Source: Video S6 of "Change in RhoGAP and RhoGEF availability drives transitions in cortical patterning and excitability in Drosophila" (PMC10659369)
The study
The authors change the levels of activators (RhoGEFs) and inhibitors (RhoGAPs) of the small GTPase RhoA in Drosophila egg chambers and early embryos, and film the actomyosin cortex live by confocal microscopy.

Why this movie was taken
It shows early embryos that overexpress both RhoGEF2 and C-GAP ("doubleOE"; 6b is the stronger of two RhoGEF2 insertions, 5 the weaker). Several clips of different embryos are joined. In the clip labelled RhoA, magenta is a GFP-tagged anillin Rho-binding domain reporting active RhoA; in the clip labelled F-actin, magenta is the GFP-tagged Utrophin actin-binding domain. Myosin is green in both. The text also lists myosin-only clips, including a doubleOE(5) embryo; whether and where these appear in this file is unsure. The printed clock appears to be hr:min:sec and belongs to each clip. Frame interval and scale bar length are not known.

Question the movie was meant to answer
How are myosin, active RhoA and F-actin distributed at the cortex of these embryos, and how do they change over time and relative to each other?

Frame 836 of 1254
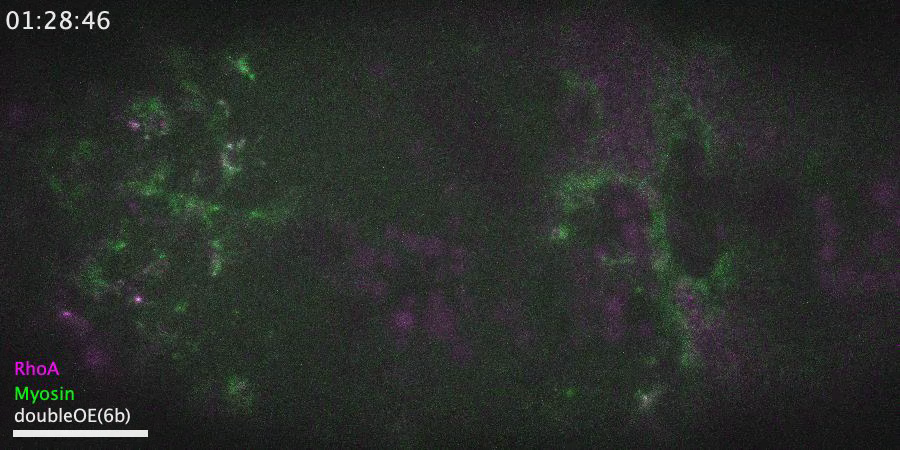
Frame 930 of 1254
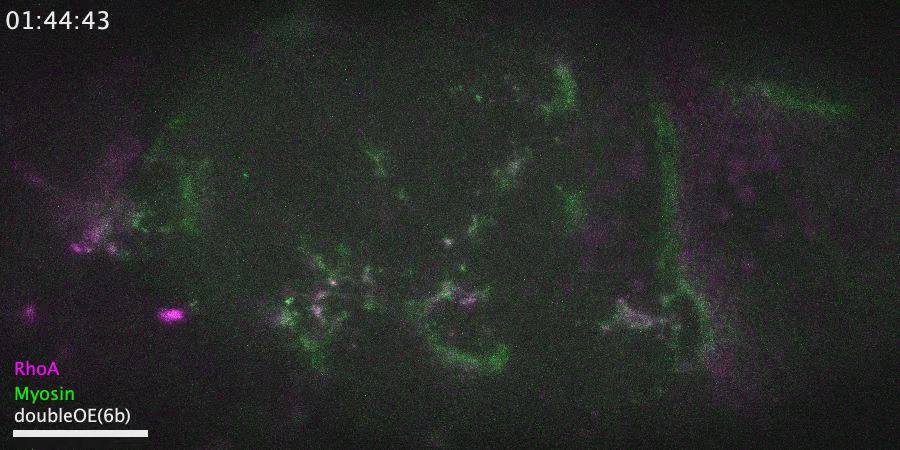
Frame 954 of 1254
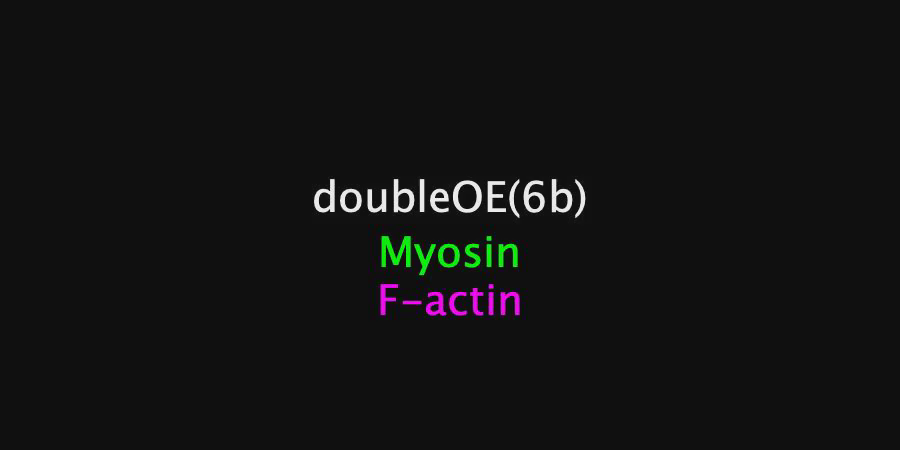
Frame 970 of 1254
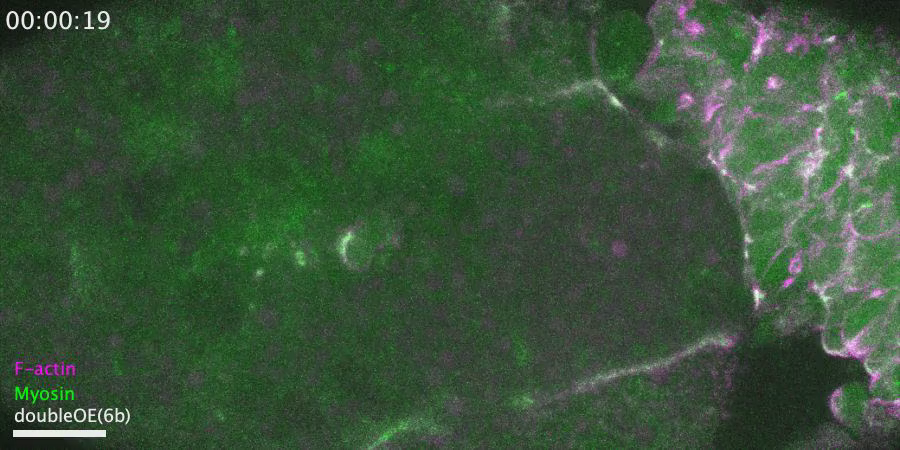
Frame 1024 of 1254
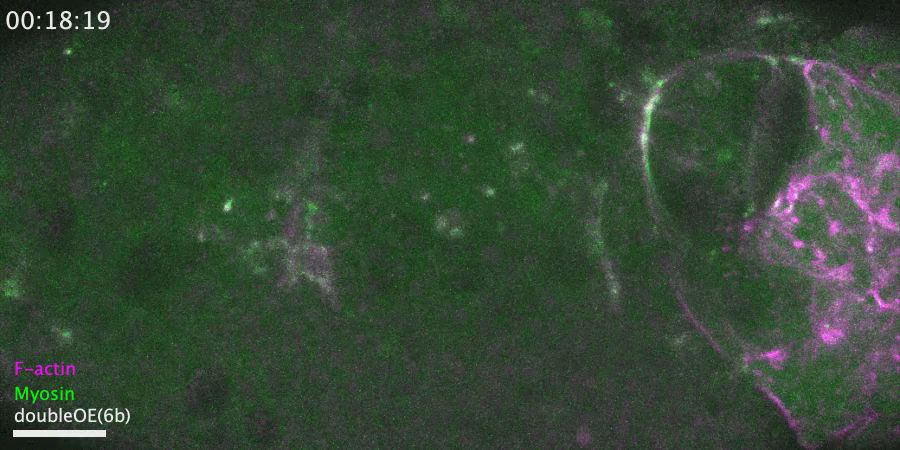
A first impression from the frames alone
Converging fronts trap active RhoA in a myosin-bordered triangle, then vanish without crossing. Seen: at 1:41:14 myosin strands border a triangle filled with RhoA reporter, and my notes record both fronts gone within a minute. A similar RhoA-filled double strand stands at 1:48:12 when the clip ends. Established: colliding waves in an excitable medium annihilate. Inference: the triangle is where the leading RhoA fringes merge before myosin and inhibition arrive. It separates an excitable wave from a passive contractile ridge, which could pass, merge or persist.

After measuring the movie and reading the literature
Colliding RhoA-led waves meet and cancel out
In one fly embryo whose cell layer has broken down, contractile waves that ran into each other vanished instead of passing through in four of five meetings checked, and in two of them a patch of active RhoA was briefly seen between their myosin fronts; the authors already report that these waves cancel.

Three things needed for the full claim are missing or came out weak. RhoA in the enclosed patch is not shown to exceed that of a single front. A fold cannot be excluded without z-stacks. The second site, at 1:48:12, is cut off by the clip's end. All counts come from one embryo decoded at 30 s.

When cellularization fails in these embryos, the bare cortex over the yolk carries travelling bands of active RhoA followed by myosin. At 1:40:44 a front from the left and one from the upper right approach. At 1:41:14 a triangle is filled with RhoA and edged by myosin; at 1:41:44 a small Y remains; at 1:42:13 it is gone. RhoA in that ground goes from 42 to 62 and back to 44 grey levels while myosin in its centre stays low, so it is not bleed-through. Such a patch is clear in two of five meetings (910 and 934).

The fronts vanish after contact in four of five meetings. Myosin crest height falls from 33 to 7, 34 to 7, 22 to 5 and 24 to 5 against a wave-free level of about 4-8. The fifth, at 1:29:16, fades slowly over about 90 s, and strands further left were not tracked, so I do not count it. Meetings recur in this region about every 240 s by myosin (autocorrelation 0.78), though the RhoA trace shows little periodicity (0.18).

'Trap' goes too far. A uniform patch test gives 28.5 at 910 and 18.1 at 934, against 13.5-25.5 in single-front frames and up to 19 in wave-free frames because of yolk. Overlapping leading fringes suffice. A recovery test leaned toward slower myosin return in the enclosed ground (4 of 10 tiles after one cycle against 52 of 71 elsewhere), but it is one event near the dim edge with non-independent tiles. The cause of the loss, an inhibited wake, is inferred.

The authors already report the main point: fronts 'annihilated upon collision', citing this video, with RhoA leading myosin in Fig 5D and the delay in Fig 5G. Fig S5D shows a converging pair in myosin and F-actin only; Figs 4, 6, S3 and S4 show no RhoA at a collision. Outside this paper the nearest is fibroblast dorsal ruffles, which annihilate before their actin fronts touch, with an inferred unseen regulator ahead. What is left is a RhoA-filled gap seen twice in one embryo, a predictable consequence of two published statements.

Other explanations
1. Fold, bulge or focus change where ridges squeeze the cortex (about 10% as sole cause; may contribute). For: Fig S4D shows a large wave deforming the open cortex; the 862 edge band is bright in both channels. Against: RhoA rises with little myosin at 910 and 934, and a fold does not explain the lost fronts. A membrane reporter over cytoplasmic myosin could still do this; no z-stack, so untested.

2. Real RhoA build-up beyond overlap, by advection or non-linear summation (about 15%, compatible with the main reading). For: 910 has the highest patch, 28.5-34.8. Against: 934 (18.1) lies inside the single-front range.

3. Passive contractile ridges that merge and persist (about 5%). For: 838 lingers. Against: RhoA leads, and 4 of 5 meetings leave nothing.

4. Fronts leaving the field (about 5%). Possible for the last fragment at the right edge; not for the upper strip, at 910 and 934, well inside the image.

5. Yolk autofluorescence or bleed-through (under 3%). The triangle is smooth, lasts one sample and is low in green; yolk does limit the RhoA statistics.

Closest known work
Nearest: PMC10659369 (source, opened): states annihilation in this very movie and RhoA leading myosin. Left over: the RhoA-filled patch between fronts (2 of 5 meetings) and the about 240 s recurrence, neither found described; both follow from what it states (repeating trains of RhoA-led waves).

PMC4289068 (opened at passages): fibroblast dorsal ruffles annihilate about 12 um before actin fronts touch; the authors infer a preceding regulator wave and leave it unidentified; 21% of pulses survive collision on disk-shaped cells; 5-6 min recurrence. Same: a leading component meets first. Differs: mammalian actin ruffles, no Rho reporter.

PMC9206115 (opened at passages): Ect2 + RGA-3/4 Rho/F-actin waves in frog and starfish with delayed GAP/F-actin inhibition; its annihilation passage concerns phase defects, not measured front collisions.

PMC4905281 and PMC8484676: word search found no collision passage; abstracts seen only. Excitable Rho waves in starfish and frog.

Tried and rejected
Global maxima of background-subtracted RhoA: dominated by yolk and left-side clumps. RhoA autocorrelation: 0.18 at lag 8, so period rests on myosin only. Triangle 1.5-3x a single front: dropped after the uniform patch test. Longer refractoriness: run, leans that way, but one event with non-independent tiles near the dim edge; no conclusion. Clean annihilation in all meetings: narrowed to 4 of 5 because of 838.

